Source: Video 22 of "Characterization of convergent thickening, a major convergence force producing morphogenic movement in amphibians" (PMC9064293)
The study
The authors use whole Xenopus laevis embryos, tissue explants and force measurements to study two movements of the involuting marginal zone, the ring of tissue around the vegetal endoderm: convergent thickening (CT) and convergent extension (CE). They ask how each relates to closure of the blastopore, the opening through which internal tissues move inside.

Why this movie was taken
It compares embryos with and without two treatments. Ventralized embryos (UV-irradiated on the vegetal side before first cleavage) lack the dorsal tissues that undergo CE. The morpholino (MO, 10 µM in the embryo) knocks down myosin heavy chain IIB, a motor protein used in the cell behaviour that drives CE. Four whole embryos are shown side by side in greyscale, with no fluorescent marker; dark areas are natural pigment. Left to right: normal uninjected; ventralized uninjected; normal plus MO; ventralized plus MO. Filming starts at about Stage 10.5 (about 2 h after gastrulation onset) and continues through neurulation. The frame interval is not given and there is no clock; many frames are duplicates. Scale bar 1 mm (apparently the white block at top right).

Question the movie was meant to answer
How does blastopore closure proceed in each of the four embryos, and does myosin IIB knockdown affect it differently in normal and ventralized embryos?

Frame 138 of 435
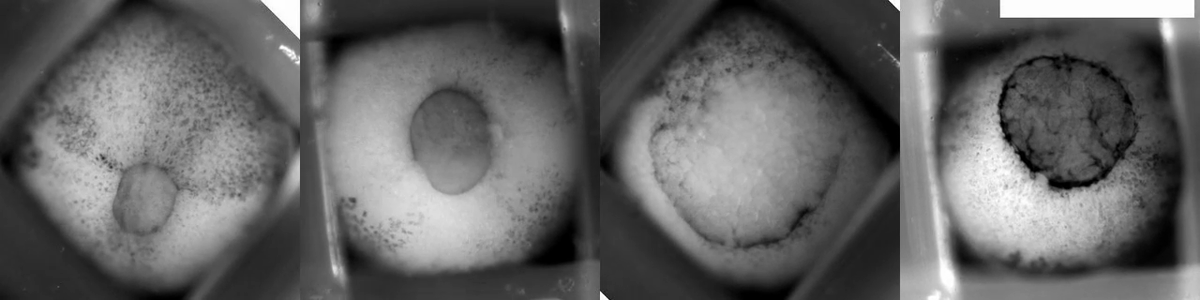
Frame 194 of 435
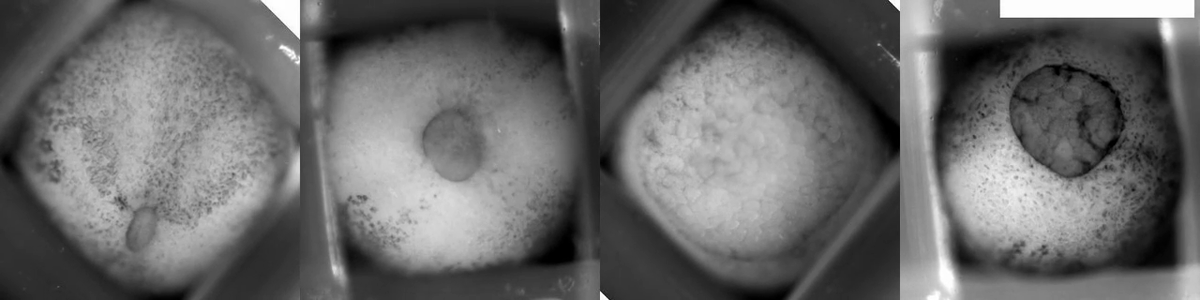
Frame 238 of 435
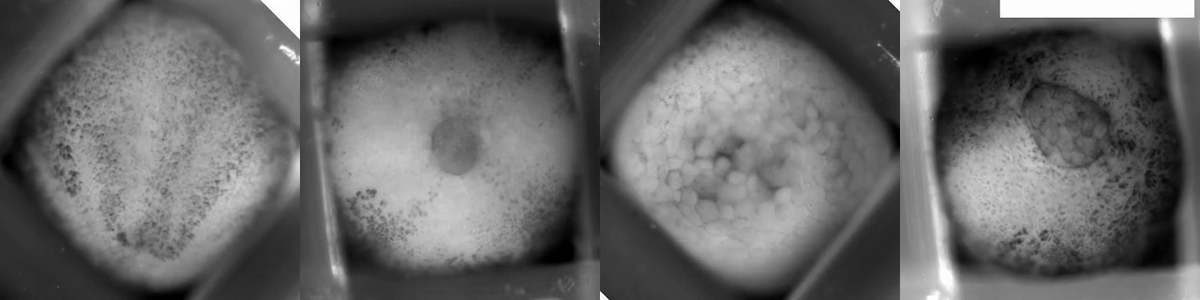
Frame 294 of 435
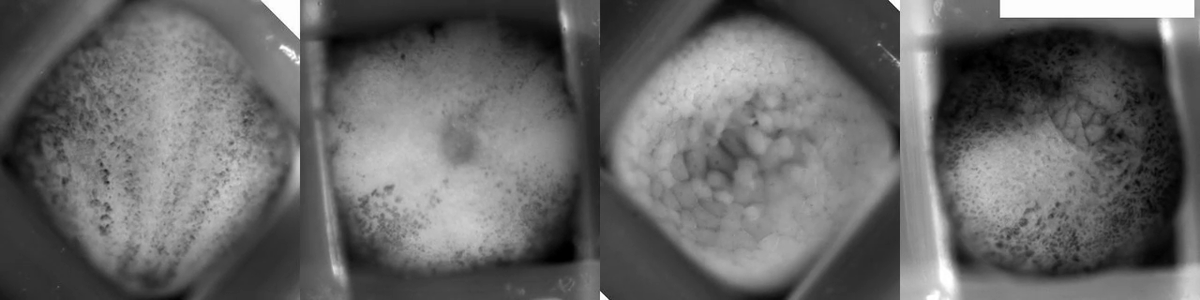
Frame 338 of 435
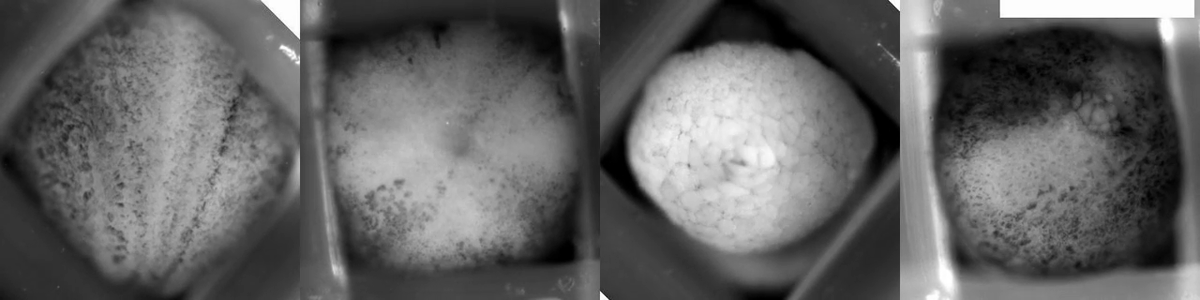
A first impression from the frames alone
Endoderm cells become individually distinct in both morphants over a similar period, even though one blastopore gapes and the other is closing. Seen: from about 198-238 the normal morphant's yolky cells round up and leave pits. Over about 211-297 the ventralized morphant's remaining endoderm cells also become large and convex with dark borders, although its blastopore is shrinking. The uninjected ventralized plug stays comparatively smooth over the same frames. Inference: outward stretch cannot easily explain a change shared by a gaping and a closing embryo, so myosin IIB loss may directly alter endoderm cortical tension or adhesion. Known: non-muscle myosin II supports cortical tension and cell cohesion in many tissues. This would make endoderm mechanics a second knockdown effect beside failed CE. Alternatives are ageing of long-exposed endoderm, crowding in the small plug and better focus.

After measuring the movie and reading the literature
Yolk cells round up in myosin-depleted embryos
In this movie the exposed yolk cells of both frog embryos depleted of a motor protein (2 of 2) come to look separate and rounded, but in different ways and apparently at different times, and with one embryo per condition and no control injection the movie cannot show that the treatment itself loosens yolk cells.

First, what is missing: one embryo per condition, no control morpholino, no endoderm-only knockdown and no membrane imaging. The cause therefore stays untested.

What is seen. The endoderm is the yolky mass the blastopore closes over. In 2 of 2 morphants its cells become separate and rounded; in the 1 uninjected ventralized embryo beside them they do not. The normal morphant is smooth until about frame 160; cell-scale contrast then climbs from 0.017 to 0.079 by 297 as cells round and pits open. In the ventralized morphant pigment fades first, then large convex cells stand out from about 238-260, without pits. The onsets look at least 65 file frames apart, although pigment may hide an earlier start. So the shared change is real in kind, not confirmed in time.

How far the control can be trusted. The ventralized morphant's panel has about four times the contrast everywhere, and the plug-to-ectoderm ratio shows no morphant excess. A pasted-in morphant pattern is plain in the control plug only at half strength or more. Yet at matched plug size only the morphant shows complete outlines.

Is stretch excluded, as the reader argued? Not for the gaping embryo. Its rim moves outward by about 20% from frame 86 to 200, starting before rounding, and the pits vanish when the ectoderm slips away and the mass contracts. Figure 7A shows another normal morphant with bulging, cobbled endoderm and a pit. For the closing embryo, crowding is weaker: 1 of 5 ventralized embryos without morpholino (Video 1 left) breaks into lobes and extrudes cells, but this movie's control shrinks further without lobing.

The direct hypothesis survives. The one dnWnt embryo gapes from about G+4.3 to G+8 h and stays smooth, where even a quarter-strength pattern would have been measurable. So gaping alone did not round its cells; I did not measure whether its rim widened. Against the hypothesis, Figure 7A's ventralized morphant shows no visible rounding, at low resolution.

The paper scores closure and, in passages read, does not describe endoderm rounding. The nearest opened paper shows rounded, less cohesive endoderm after C-cadherin knockdown. What remains new is a sighting in two IIB morphants; earlier IIB papers could not be retrieved.

Judgement: observation partly confirmed, cause undecided. Two mechanical routes are likeliest (about 45%), a direct IIB effect next (about 25%), imaging and toxicity the rest.

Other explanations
1) Direct loss of endoderm cohesion or cortical tension from IIB knockdown (first reader), about 25%. FOR: 2 of 2 morphants vs 0 of 1 control here; outlines at matched plug radius only in the morphant; gaping dnWnt endoderm stays smooth (plug DoG 0.005-0.006 at frames 120-210 of Video 23, about G+4.3 to G+8 h, where 0.25x of the morphant pattern gives 0.013-0.019), so gaping alone, for that long, did not round cells in 1 embryo. AGAINST: different form and apparent onset; reversal in the normal morphant; Fig. 7A ventralized morphant shows no visible rounding (low resolution); Video 1 left goes lumpy without MO. Lower cortical tension alone should flatten free surfaces, so adhesion would also have to fall (inference). dnWnt widening was not measured; DoG there rises to 0.008-0.013 at frames 240-260, when the embryo is turning and the ROI nears the rim, so that late value is not interpretable.
2) Imaging contrast, pigment and focus, about 15% for the ventralized difference. FOR: 4x panel contrast; plug/ectoderm ratio shows no morphant excess; control plug blurs. AGAINST: complete outlines and loose cells in the morphant; the normal morphant's rise is within one panel.
3) Non-specific MO toxicity, clutch or dying tissue, about 15%. FOR: no control-MO embryo; normal morphant loses its ectoderm cover. AGAINST: ventralized morphant closes.

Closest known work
Nearest, opened: PMC5589415. C-cadherin knockdown makes Xenopus vegetal endoderm cells rotund and lowers tissue surface tension; injected RGD peptide causes endoderm cell rounding and detachment by gastrula stage. Same: tissue and rounded look. Differs: cadherin/fibronectin, not myosin IIB; early gastrula and explants, not late exposed endoderm. What is left as new is only the sighting of rounded exposed endoderm in 2 IIB morphants; a IIB mechanism is not shown.
PMC526375, opened: XCEP2 MO delays closure and dissociates animal caps. Differs in gene and tissue.
PMC5896886, opened in passages: same group's force measurements; no endoderm IIB phenotype in them.
PMC9064293: source, opened. Skoglund 2008, Rolo 2007 and Rolo 2009 on IIB morphants were not retrieved, so an earlier description cannot be excluded.

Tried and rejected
Raw contrast between panels: rejected, the ventralized morphant's panel is about 4x higher throughout. Plug/ectoderm ratio: no morphant excess; the ectoderm there is more pigmented, so not decisive, but it counts against the claim. Video 1 left (no MO) has a higher late ratio (about 3-5) than the morphant. Video 23 ventralized+dnWnt: plug DoG rises 0.007 to 0.013 and faint lobes appear only on self-scaling. Injection test set the detection limit. Rim tracing failed at 105 and 120 deg (jumps to 126-134 px, the well edge) and at later frames elsewhere. Of 434 frame steps 216 are duplicates. Plug ROIs were placed by eye. My earlier statement that the dnWnt rim does not retreat is withdrawn: it was not measured and may widen slightly. Video 22 has no clock; no hours are claimed for it.

